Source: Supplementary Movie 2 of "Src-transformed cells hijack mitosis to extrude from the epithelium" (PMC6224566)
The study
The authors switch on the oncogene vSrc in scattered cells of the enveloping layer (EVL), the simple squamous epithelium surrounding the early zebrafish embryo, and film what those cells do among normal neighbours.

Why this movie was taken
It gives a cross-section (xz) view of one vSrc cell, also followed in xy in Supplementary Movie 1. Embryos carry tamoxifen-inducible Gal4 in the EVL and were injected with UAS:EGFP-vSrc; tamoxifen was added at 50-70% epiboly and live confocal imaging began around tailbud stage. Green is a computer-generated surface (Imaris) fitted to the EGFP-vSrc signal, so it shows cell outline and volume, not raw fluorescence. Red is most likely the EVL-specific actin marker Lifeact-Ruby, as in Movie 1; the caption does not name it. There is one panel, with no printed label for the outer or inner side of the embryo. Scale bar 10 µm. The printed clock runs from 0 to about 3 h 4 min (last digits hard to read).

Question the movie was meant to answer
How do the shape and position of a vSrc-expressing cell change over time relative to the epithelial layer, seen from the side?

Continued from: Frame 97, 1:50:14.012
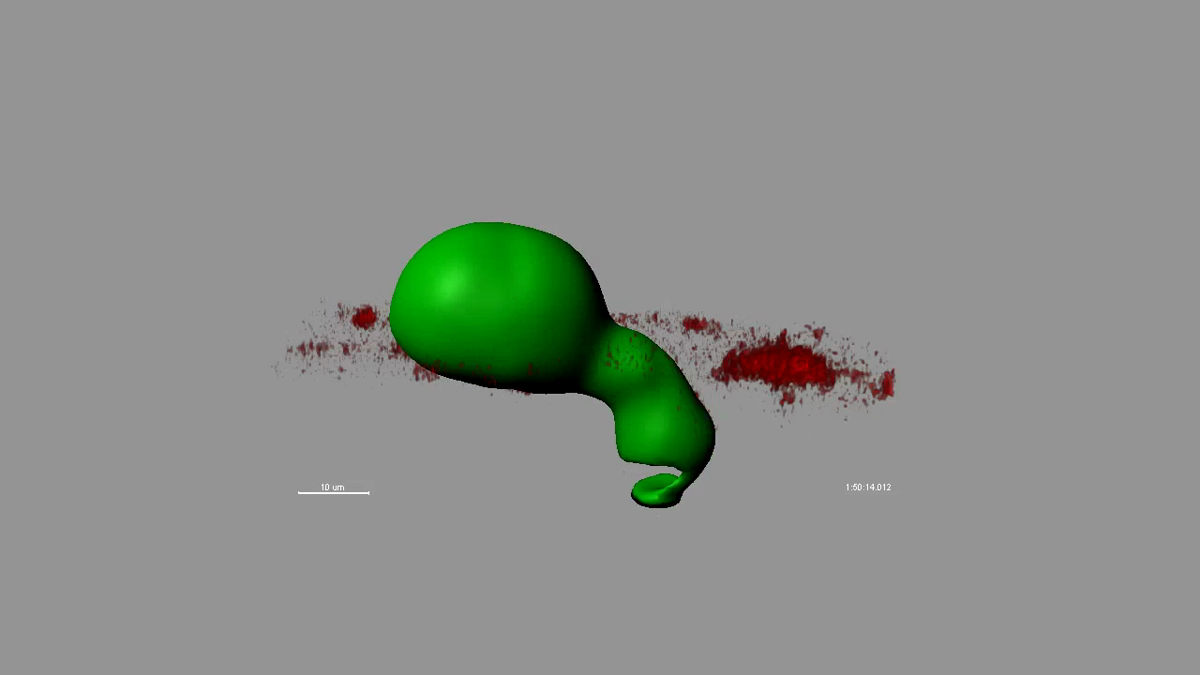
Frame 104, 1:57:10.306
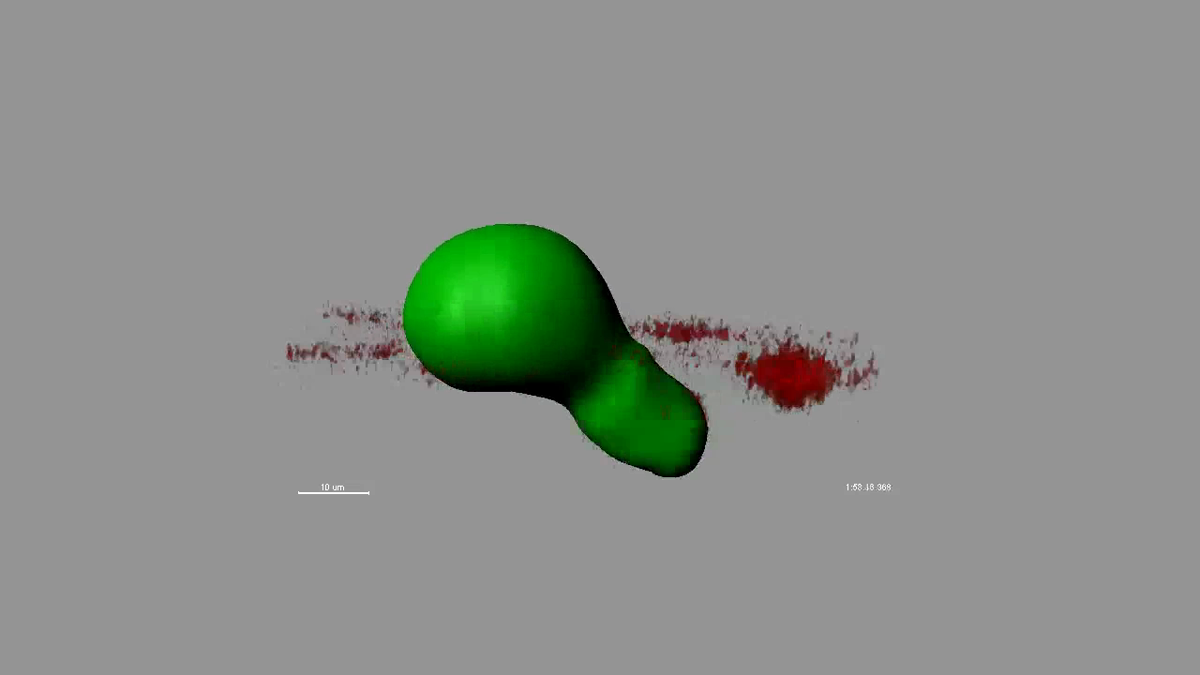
The vSrc cell is withdrawing the thin tip of its lobe and reshaping what remains into a stout, blunt process, still broadly connected to its dome. The tip loses about 4 µm of depth, almost all early in the interval, and the lobe then holds its reach. The previous note's 7 µm advance was therefore partly short-lived, though poor surface fitting of a dim tip may exaggerate both changes.

The dome's far flank meanwhile moves steadily about 2 µm inward and its crest shifts toward the lobe without rising. The neck stays open at roughly 12 to 13 µm. Cytoplasm may be starting to shift from dome to lobe, although the dome could simply be rounding. In the surface view of the same cell (Supplementary Movie 1), actin concentrates where the dome meets the neck, so a contractile structure may be gathering there, outside the section shown here.

A small actin patch forms on the lobe's neighbour-facing side, then fades, as cortical actin reassembling on a bleb might do; a neighbour's contact could look similar. The separate plaque shortens from about 18 to 15 µm and thickens slightly, perhaps contracting at the contact between two other cells. Basal closure is still not visible, and the cell remains in the sheet.

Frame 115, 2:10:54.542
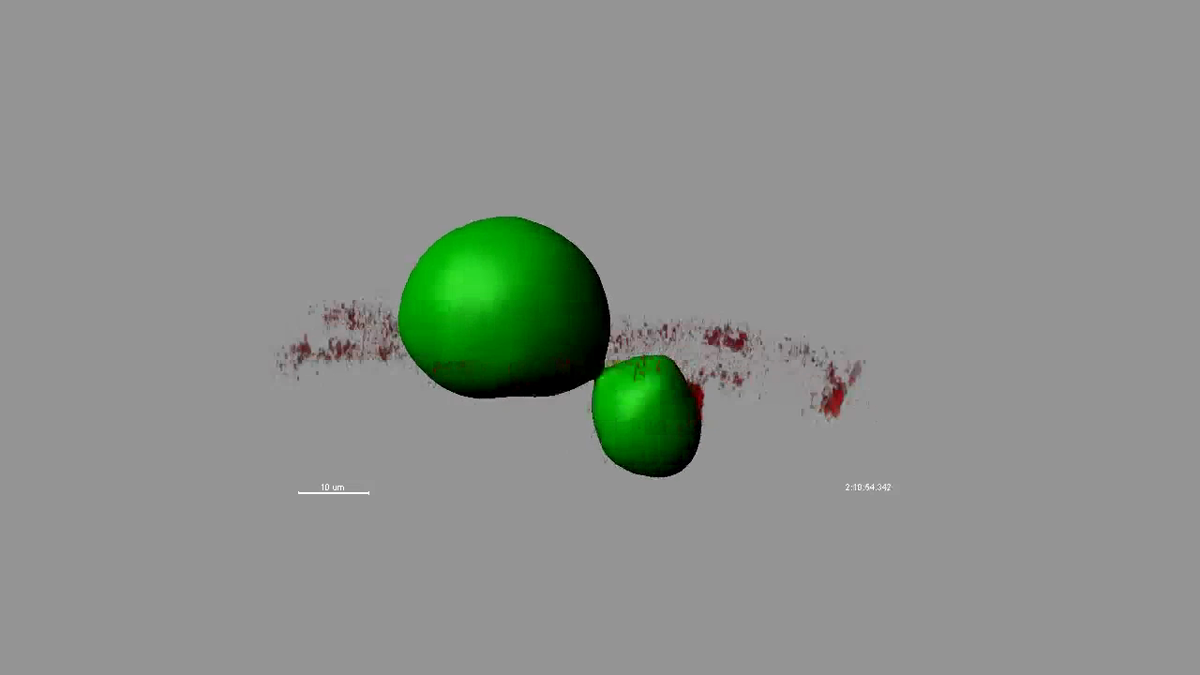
The vSrc cell is pinching in two at junction level, into a large outer body and a smaller basal one. Its lobe first broadens and briefly raises a knob on its shoulder while the neck widens to about 15 µm, then rounds up as the neck falls back to about 10 µm. In the last minute or so the neck shrinks until the bodies barely touch. A thread too thin for the fitted surface may still join them, and the earlier constriction did reopen.

The outer body, now about 30 by 26 µm, rounds fully without rising much, while the basal one is about 15 by 17 µm. I was wrong to suggest that cytoplasm was moving into the lobe. A contractile ring probably cut the cell roughly parallel to the sheet: the surface view of the same cell (Supplementary Movie 1) shows actin concentrated at the neck before the cut, although no complete ring is resolved. Squeezing by neighbours could look similar.

Actin persists on the lobe's outer face, where the surface view shows the lobe's own actin cortex. The distant plaque shrinks to a few micrometres here, but actin dims across this whole section at the same moment and the plaque stays bright in the surface view, so it has probably left the section. The outer body still sits partly within the layer, so release is not yet shown.

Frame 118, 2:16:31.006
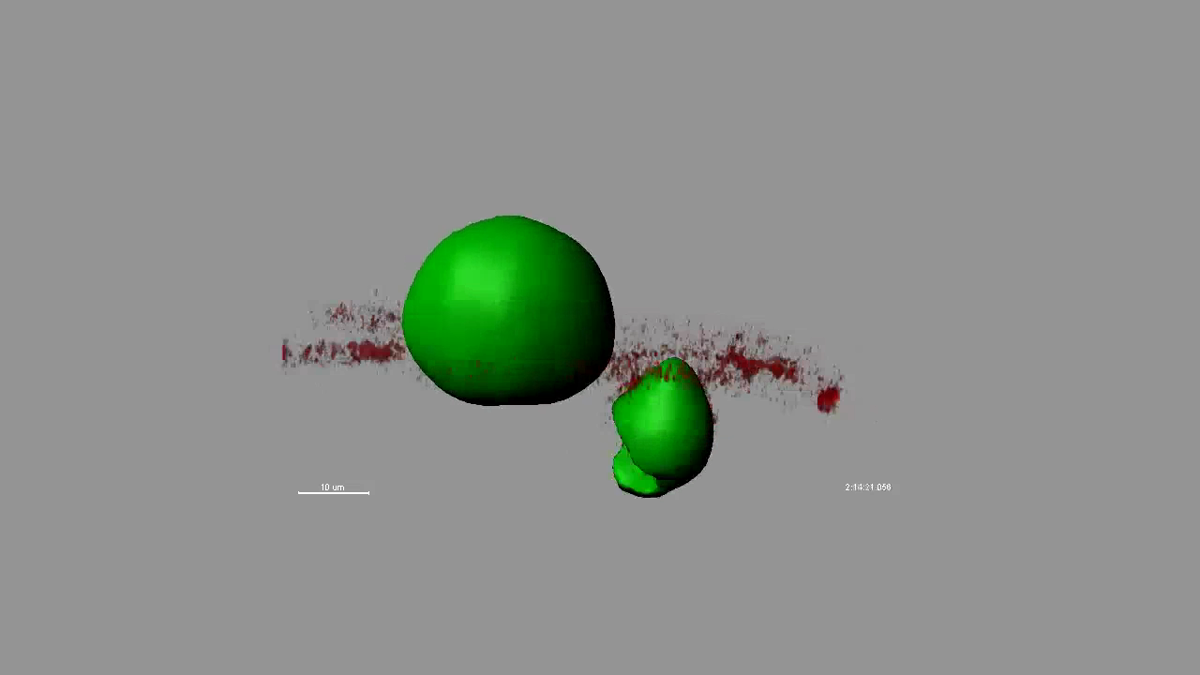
The vSrc cell has now separated, as far as the EGFP-vSrc surface can show, into a large outer body and a smaller basal one. The two part almost at once and stay apart for the rest of the interval, about three and a half minutes, with the gap widening to roughly 4 µm, unlike the earlier constrictions, which reopened. A fine bridge could still escape the fitted surface.

The outer body remains round, about 30 by 27 µm, and does not rise, so it still spans the actin band and is not released. The basal body stays active: it first points toward its former partner, then narrows and puts out a curled process underneath, probably a bleb or protrusion, though incomplete fitting could produce the hollow shape.

Actin fades over the whole section at first and then returns, while the surface view of the same field (Supplementary Movie 1) stays equally bright, so its loss from the basal body's outer face does not show a lost contact. The returning signal runs along the neighbouring layer and across the gap, perhaps as neighbours begin to seal between the bodies, but it cannot prove closure. Unequal division and fragmentation both remain possible, since no nuclei are labelled.

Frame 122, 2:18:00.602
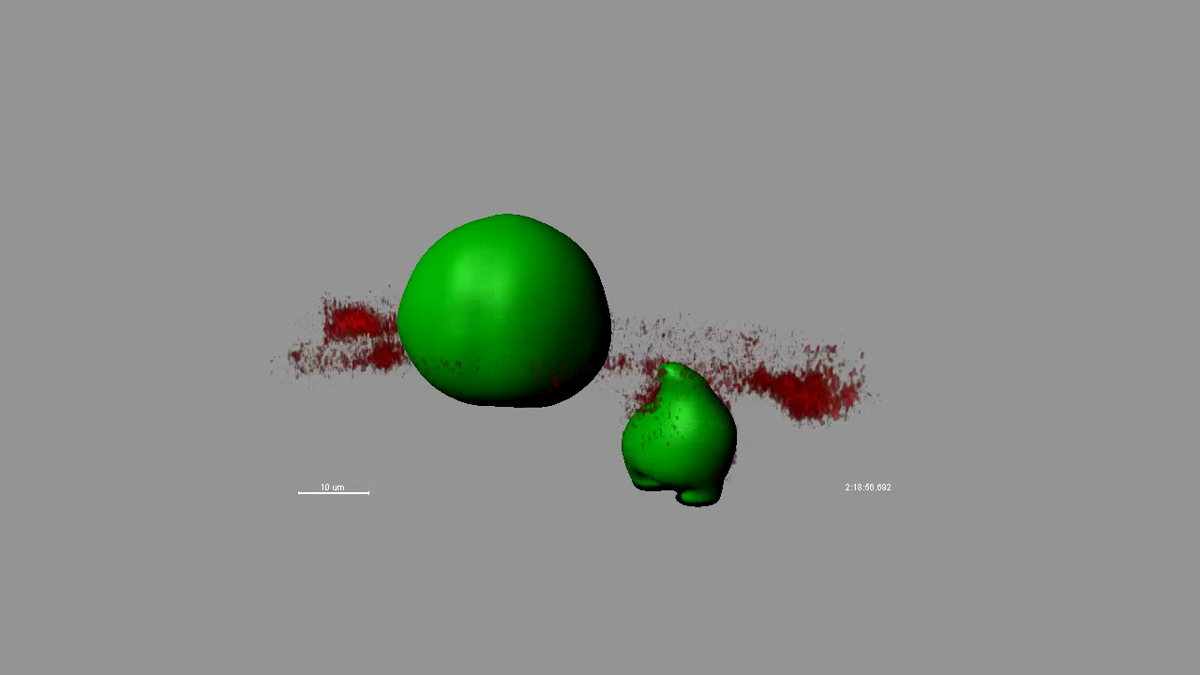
The two vSrc-derived bodies stay separate, and the basal one keeps remodelling while still reaching the epithelium. Its top narrows into a short, blunt stalk that remains at the actin band, while the body below broadens from about 14 to 16 µm and shifts roughly 2 µm away from the outer body. The stalk could be a remaining attachment to the layer or a remnant of the severed neck. On its underside, a side bulge swells over the curled process, and the process is then replaced by two short, blunt feet, which favours repeated blebbing or protrusion, allowing for imperfect surface fitting.

Actin collects at the stalk's shoulder facing the outer body, probably in its cortex or a neighbour's contact. Actin across the gap becomes sparser, so my suggestion that neighbours were sealing there is weakened. It builds up steadily farther along the layer on both sides, perhaps at neighbour junctions. The outer body stays round, about 30 by 27 µm, and has not risen or been released.

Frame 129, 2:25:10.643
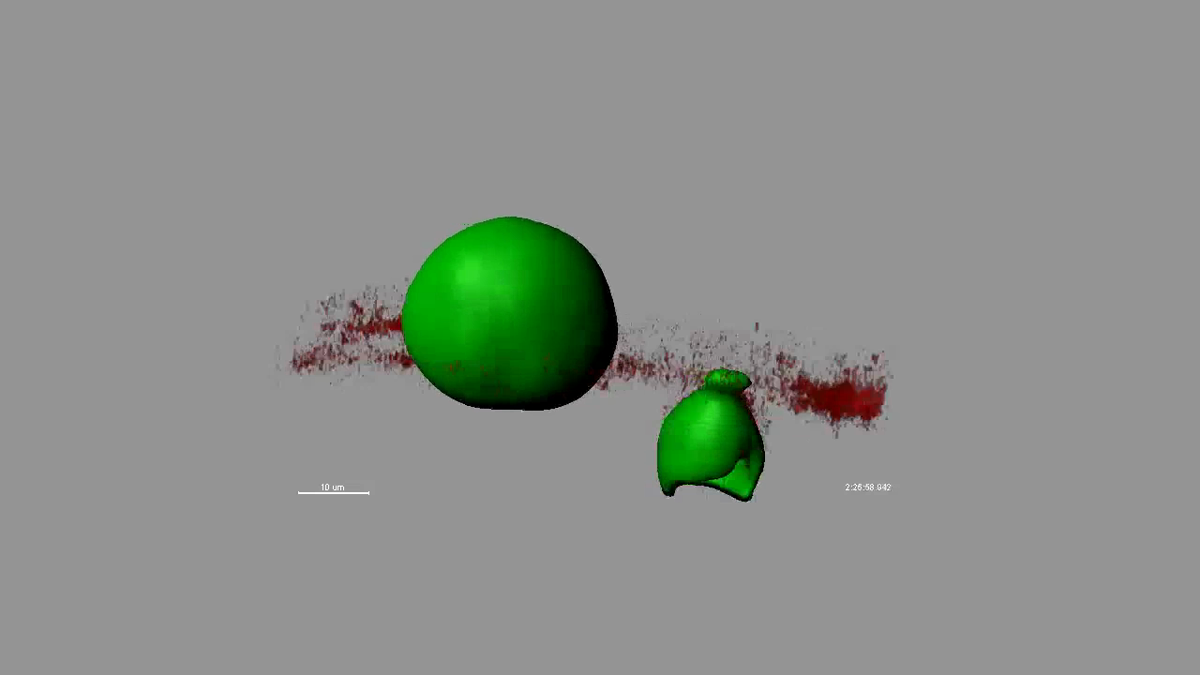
The two vSrc-derived bodies are moving further apart sideways, and the basal one is reshaping its connection to the layer. Over about eight minutes the basal body shifts some 4 µm away from its former partner, roughly in step with the dense actin plaque beyond it, while actin on the far side of the outer body hardly moves. The basal body may therefore be carried by that part of the sheet, or may be crawling beneath it. Its tapered stalk gives way, fairly abruptly mid-interval, to a knob about 6 µm wide above a constricted waist. The knob sits in the actin band and could be held at a junction, or could be a bleb.

Its underside becomes notched, briefly ring-like and finally hollow, probably where EGFP-vSrc is too dim for the surface fit. My count of separate feet as evidence for blebbing was thus too confident.

Actin at the stalk's shoulder fades, while the plaque persists. The outer body remains round, about 30 by 27 µm, and still spans the layer without rising.

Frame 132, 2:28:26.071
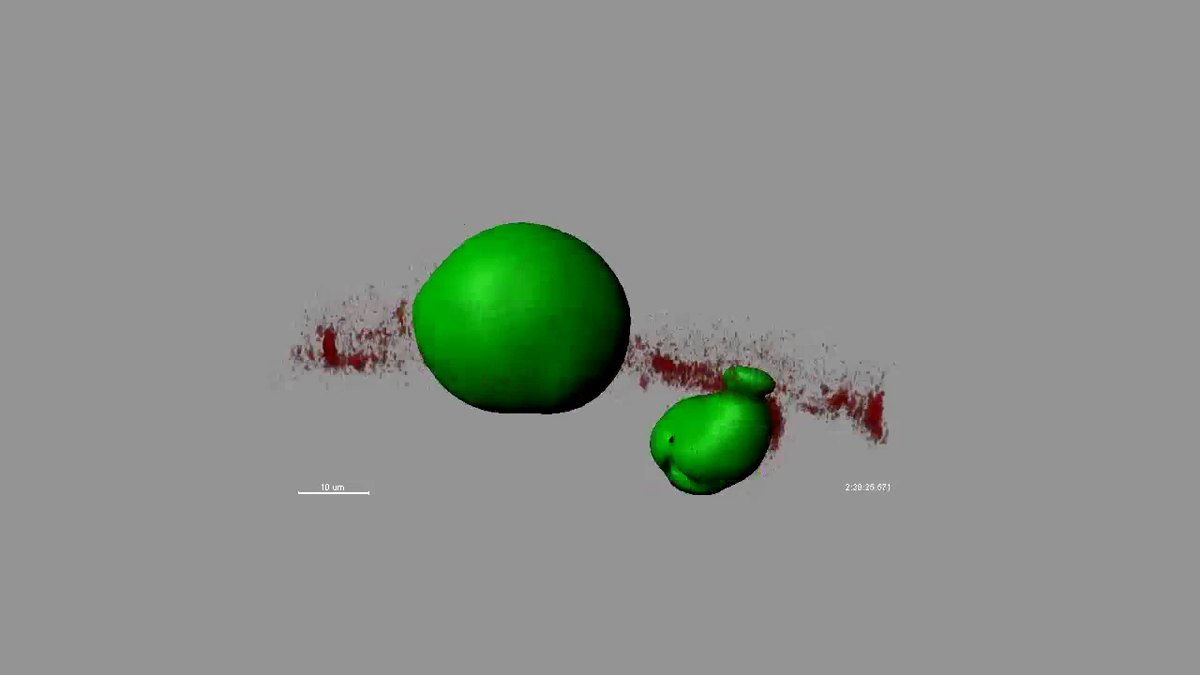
The basal vSrc body is rounding up and tilting back beneath the outer body, while its top stays in the epithelium. Over about three and a half minutes it first narrows from about 15 to 12 µm across, then abruptly becomes a compact ovoid about 17 µm wide whose lower end swings toward its former partner. The knob persists at the actin band above its waist and widens to about 7 µm, which favours a held attachment over a short-lived bleb. The hollow underside closes to a crease and small hole, supporting dim EGFP-vSrc or thin cytoplasm there rather than true loss of material.

Actin builds between the outer body and the knob, and hugs the basal body's opposite flank just below the waist. Cortical contraction could be driving the rounding, though neighbours gripping or sealing around it could look similar. The plaque beyond breaks up, weakening my idea that it carried the basal body along.

The outer body shifts sideways by about 1.6 µm, late, but neighbouring cells move the same way in the surface view (Supplementary Movie 1), so this is probably drift of the embryo. It remains about 30 by 27 µm and has not risen out of the layer.

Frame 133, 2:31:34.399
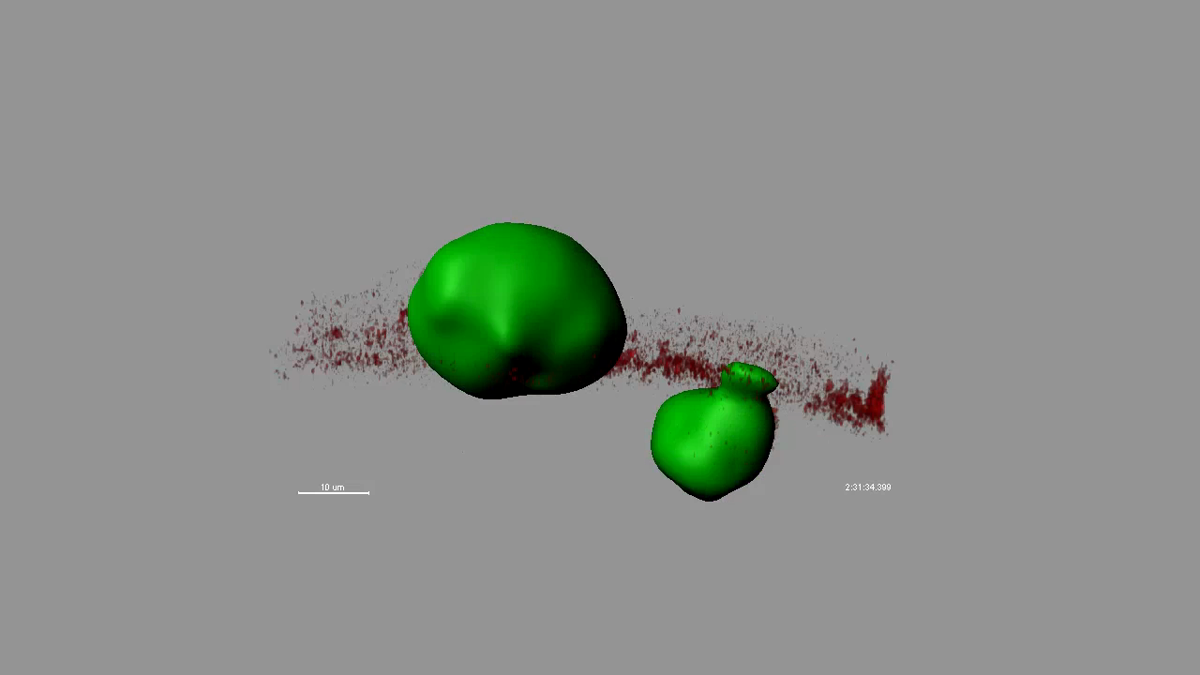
The outer vSrc body abruptly loses its smooth, round form, the first clear change in it since the two bodies separated, and it has probably ruptured or begun to die. Within about a minute its base retracts by about 2 µm while its crest stays level, so it becomes about 30 µm wide and 24 to 25 µm tall, with furrows converging on a pit near the base. In the surface view of the same cell (Supplementary Movie 1), actin signal inside this body falls to about half or less at the same moment and its smooth EGFP-vSrc outline becomes ragged, while the neighbours keep theirs. Loss of the cell's membrane and cytoplasm would do this; uneven cortical contraction or neighbours pressing in could dent it, but would not readily empty it. The few actin flecks at the pit do not show a closing ring.

The basal body remains about 17 µm wide but smooths out, its crease and hole gone, which again favours dim signal over lost material. Its knob stays at the actin band. Actin on its outer flank thins, so a lasting grip there looks less likely, while actin between the bodies now reaches the outer body's edge, perhaps at a neighbour contact. The outer body still spans the layer and is not released.

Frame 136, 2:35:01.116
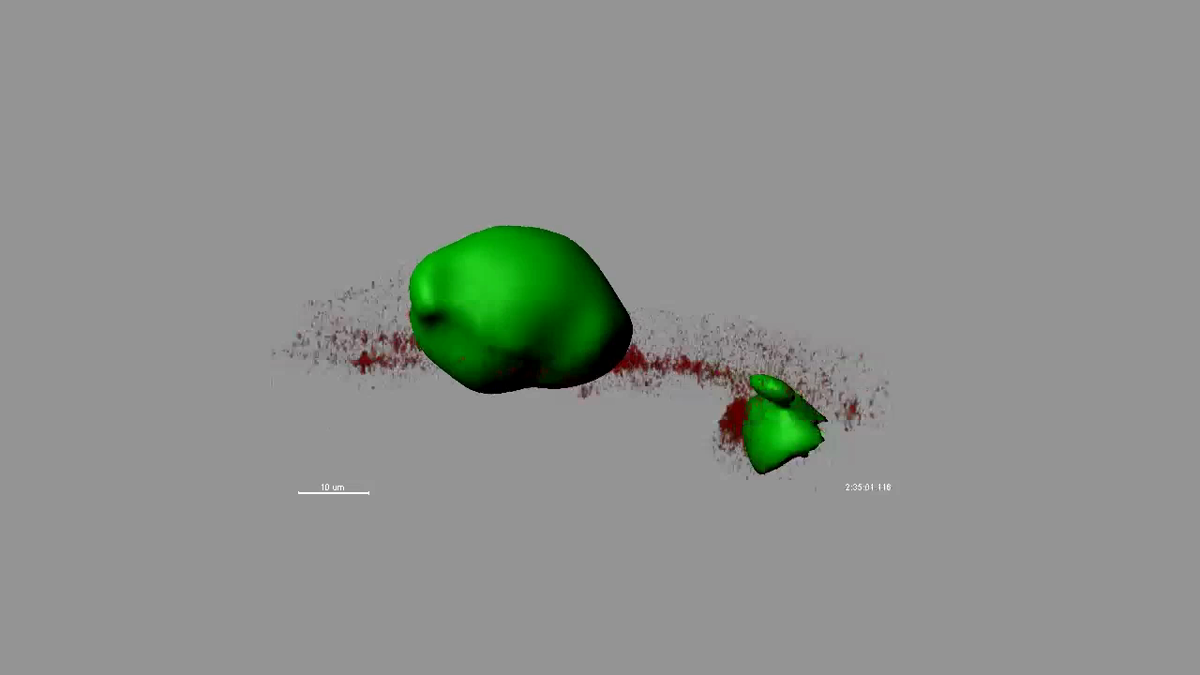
The basal vSrc body seems to collapse abruptly away from its former partner, but it is more likely turning an actin-rich pole poor in EGFP-vSrc toward it. In about a minute the fitted near side pulls back some 8 µm and a blunt process appears on the opposite side; the process is then lost, leaving a ragged wedge about 12 µm wide. Dense actin appears at the same time where the near side had been. In the surface view of the same body (Supplementary Movie 1), it remains a nearly full disc with a dense actin cap pressed to one side, so little volume is lost. The cap could be its own contractile rear, as in other blebbing cells, or a neighbour's contact. The knob flattens and tilts but still meets the layer.

The outer body smooths its earlier furrows, keeps a notch in its far flank and becomes pointed toward the actin between the bodies. Its actin signal does not come back in the surface view, which fits a collapsed, dying remnant still held by neighbours better than a contracting cell. At about 31 by 24 µm it has not risen, and no basal closure is visible.

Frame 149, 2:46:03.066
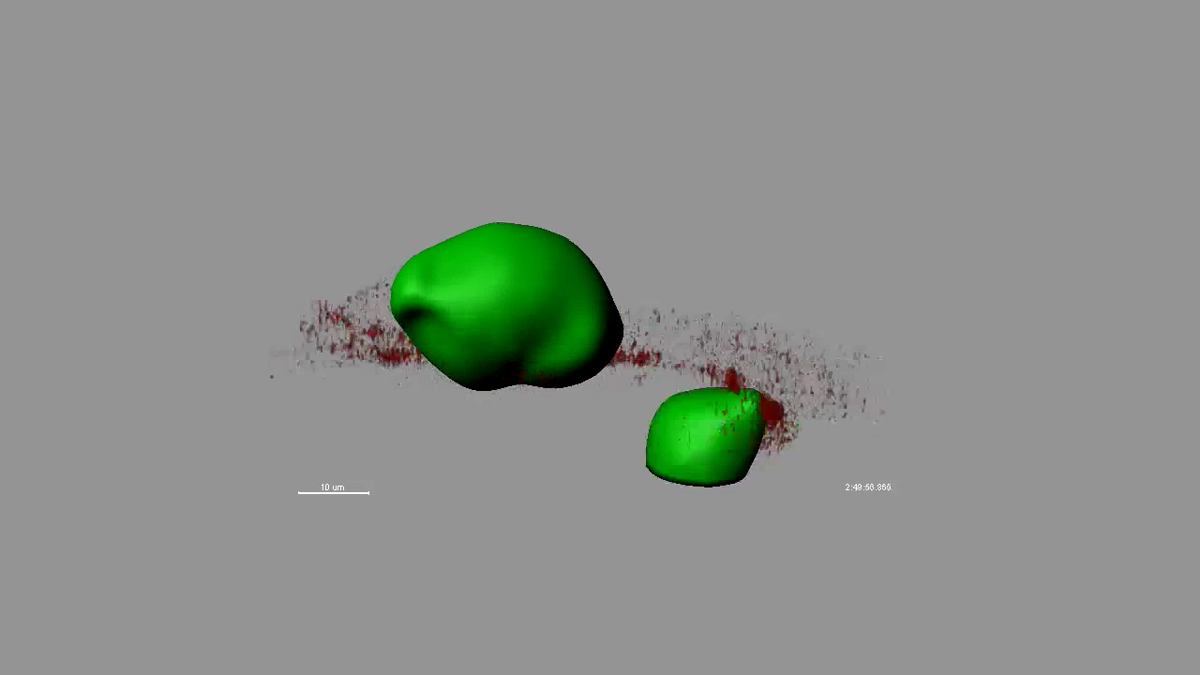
The basal vSrc body pivots with its actin cap and loses its knob in the actin band, so it now lies almost wholly beneath the epithelium. The knob goes early. The ragged wedge thins further, refills quickly to about 14 µm across, narrows again, then late and abruptly becomes a smooth body about 16 by 14 µm, its near edge some 11 µm closer to the outer body. This recovery argues against fragmentation of the basal body and favours dim EGFP-vSrc or incomplete fitting during the apparent collapse.

Dense actin first borders its near side, then overlies its upper face and ends at the opposite upper shoulder, behind the late swing. In the surface view (Supplementary Movie 1) the same actin stays pressed to the body as a cap and travels roughly halfway round its edge in these fifteen minutes. It is therefore probably the body's own actin-rich rear, as in other blebbing cells, though a neighbour's contact about which the body rolls could look similar. The upper shoulder still meets the layer, so full detachment is unproven.

The outer body extends its notched far flank by about 2 µm, but in the surface view it stays poor in actin, so this is probably passive slumping or a pull by neighbours. It still spans the layer without rising.

